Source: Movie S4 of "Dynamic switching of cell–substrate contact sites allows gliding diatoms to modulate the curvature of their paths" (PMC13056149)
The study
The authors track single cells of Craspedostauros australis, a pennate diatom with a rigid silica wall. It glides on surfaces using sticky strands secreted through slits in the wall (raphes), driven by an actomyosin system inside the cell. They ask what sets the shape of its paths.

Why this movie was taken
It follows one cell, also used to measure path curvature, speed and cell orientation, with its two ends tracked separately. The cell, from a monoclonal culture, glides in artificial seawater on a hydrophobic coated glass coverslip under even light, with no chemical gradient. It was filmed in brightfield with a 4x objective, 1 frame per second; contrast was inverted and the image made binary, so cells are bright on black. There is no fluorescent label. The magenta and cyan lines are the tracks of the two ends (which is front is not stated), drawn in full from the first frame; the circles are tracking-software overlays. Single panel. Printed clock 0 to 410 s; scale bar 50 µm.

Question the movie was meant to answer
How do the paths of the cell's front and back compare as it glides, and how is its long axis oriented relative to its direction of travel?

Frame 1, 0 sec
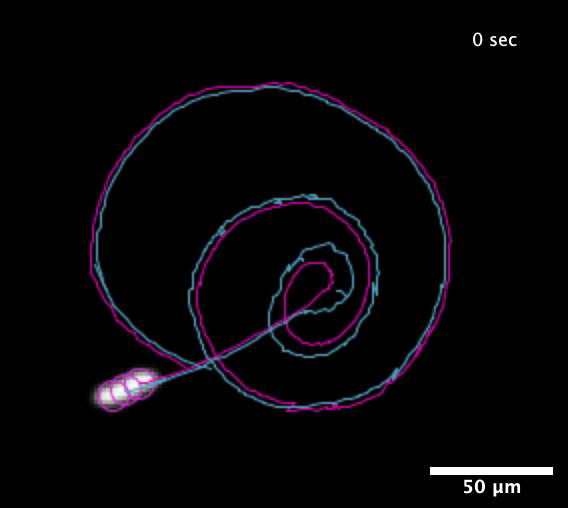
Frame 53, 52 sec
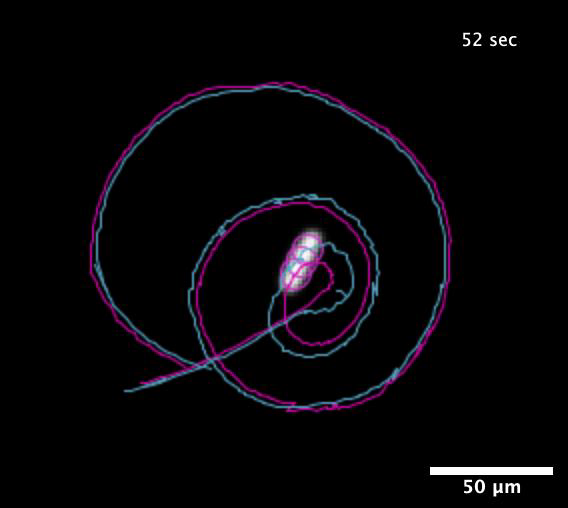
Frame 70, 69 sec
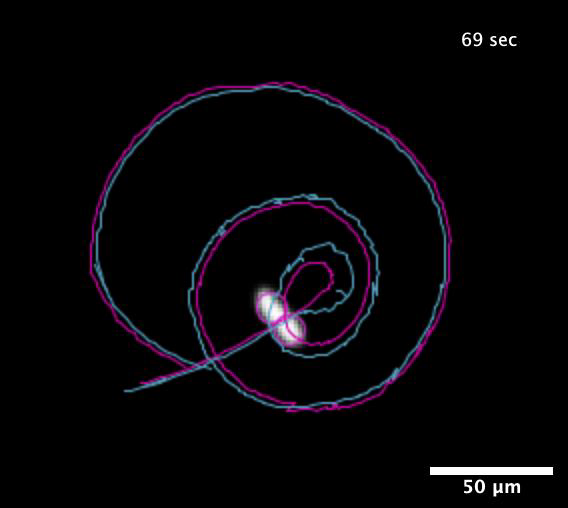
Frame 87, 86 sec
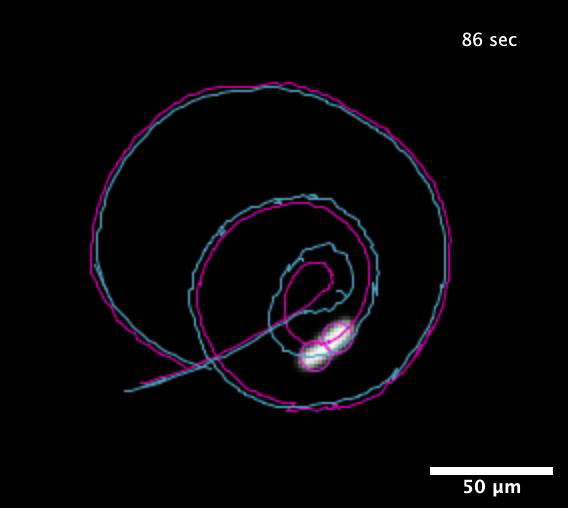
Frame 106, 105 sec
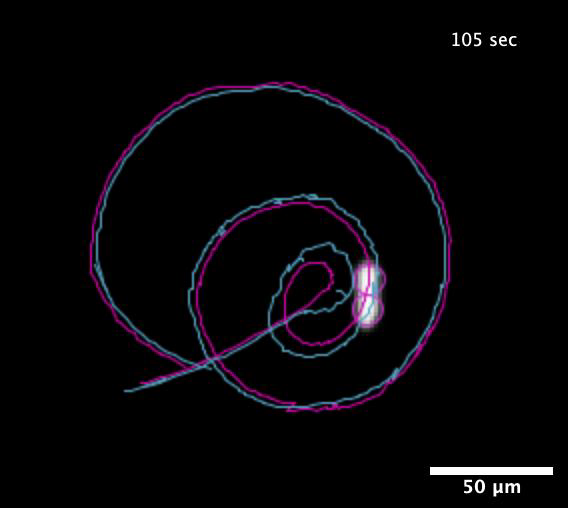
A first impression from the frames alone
One brief stop separates two gliding modes: fast and straight before, slow and always turning after, with no reversal. Seen: the cell runs straight at about 3.6 µm/s, its centre moves under 2 µm for about 5 s, then it pivots near its front through about 195° and circles with the same end leading for the rest of the record. A pause in a gliding diatom often precedes a reversal, but here polarity is kept and path geometry changes. Inference: a discrete change in contact or raphe engagement, such as one half lifting, sets path curvature, rather than gradual steering. This would make path shape a record of contact state. Alternatively, the front struck a sticky spot and the rear, still driving, jackknifed around it.

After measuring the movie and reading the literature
Diatom halts briefly, then swings into tight circles
One gliding diatom that was running almost straight halts for about five seconds and then, without reversing, swings its rear around and moves more slowly in gradually widening circles; the paper already plots and largely explains this same event.

What is untested comes first: nothing in Movie S4 shows which parts of the cell touch the glass, so the cause of its halt and turn is inferred from other cells.

What is seen, in one cell and one event, holds up. The diatom runs nearly straight at 3.5 µm/s, comes almost to rest during frames 25-29 (under 1 µm in total from frame 24), then its axis rotates at about 9° per second, 203° by frame 55. The same end leads throughout and no frames are duplicated.

Two parts of the description need correcting. The cell does not turn about a fixed point: its rotation centre lies in the leading half and keeps advancing, which weighs against a sticky spot holding it through the turn. And what follows is not one steady mode: turning falls from a peak near 0.13 per µm to about 0.015, with speed recovering from 1.4 to 2.4 µm/s and no further halt. A single contact switch could explain the onset, not the whole spiral.

Slowing accompanies the change to tight turning in 4 of 4 further transitions in three other cells, but a near-halt comes first in only 2 of them, S5 and S7. In the S2 cell, 0 of 4 deep slow-downs start a sustained tight loop; one goes with a near-180° heading change that leaves the path wide. The first reader's idea that stops divide paths into two classes therefore does not hold as a rule.

The contact test it asked for exists in the paper's own movies. In 2 of 2 contact-imaged transitions that I timed, one half lost contact before the swing: the rear half in S7, about 40 s before, and the leading half in S8, nearly a minute before (by eye). In S7 a neighbour was passing as the rear lifted. Against a simple switch, two of three cells in Fig. S7 show curvature rising while still marked as two-ended contact.

The paper already reports this. Fig. 2A-C and Fig. S3 plot this same cell; the text describes the slowdown, the back spinning about the leading apex, the sudden curvature rise and the gradual recovery, and Fig. 4 and S7 tie large changes to one- versus two-ended contact. PMC11962607 describes stop and pivot states in other species. What I did not find stated is the near-complete halt and the delay in seconds between contact loss and swing. With two cells behind it, that is a detail, and interest is low.

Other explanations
1. Front caught on a sticky spot while the rear drove on (about 10%). For: abrupt stop; thresholding hides the glass. Against: no body-fixed point stays put in the turn, and turning goes on for more than 380 s. A catch during frames 25-29 only is not excluded; clustering of stops at fixed sites was not tested.
2. Motor tug-of-war with both halves attached (about 10%). For: the paper invokes it for transient stalls. Against: no reversal here, and sustained slip afterwards. It could cause the detachment.
3. Gradual movement of the traction zone. Fits the slow widening (paper), not the more than 20-fold rise in turning within seconds.
4. Duplicated frames or overlay artefact: rejected.
5. Disturbance by a neighbour: a cell passes close to the S7 cell just as its rear lifts. In S4 no other cell is in frame at the halt.

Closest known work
PMC13056149 (source, opened): nearest. Same cell, same event, same contact-switch explanation. Left over: the near-halt and the delay in seconds between contact loss and swing.
PMC11962607 (opened, passages): five other species; Glide, Reverse, Pivot and Stop states, pivots of partly adhered cells, slow movement with high curvature. There pivots use the trailing end; here the leading half.
PMC11420354 (opened, passages): same species, myosin movement in gliding and slow cells; no path-curvature or one-ended contact link in the passages read.

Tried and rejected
Duplicate frames: rejected. Fixed tether during the turn: rejected. Two constant modes in this cell: rejected; one S2 loop does hold a plateau near 0.13 per µm at 0.65 µm/s and end abruptly. "A stop separates path classes" as a rule: rejected, 0 of 4 deep S2 slow-downs start a sustained tight loop; smaller S2 dips near 2,367 and 2,465 s also leave curvature low. "Tight always means slow": not general, as one cell in Fig. S4 turns tightly at speeds similar to its wide paths.
Limits: S7 centroid at frames 6-13 and tip at frames 8-10 merge with a passing cell; S5 unusable after about frame 160 because of overlays; S2 sampled every 7 s, cut at 3,340 s because of tracking jumps, polarity not measured. First S8 crop missed the cell; redone. Population-level test in S1 not run.

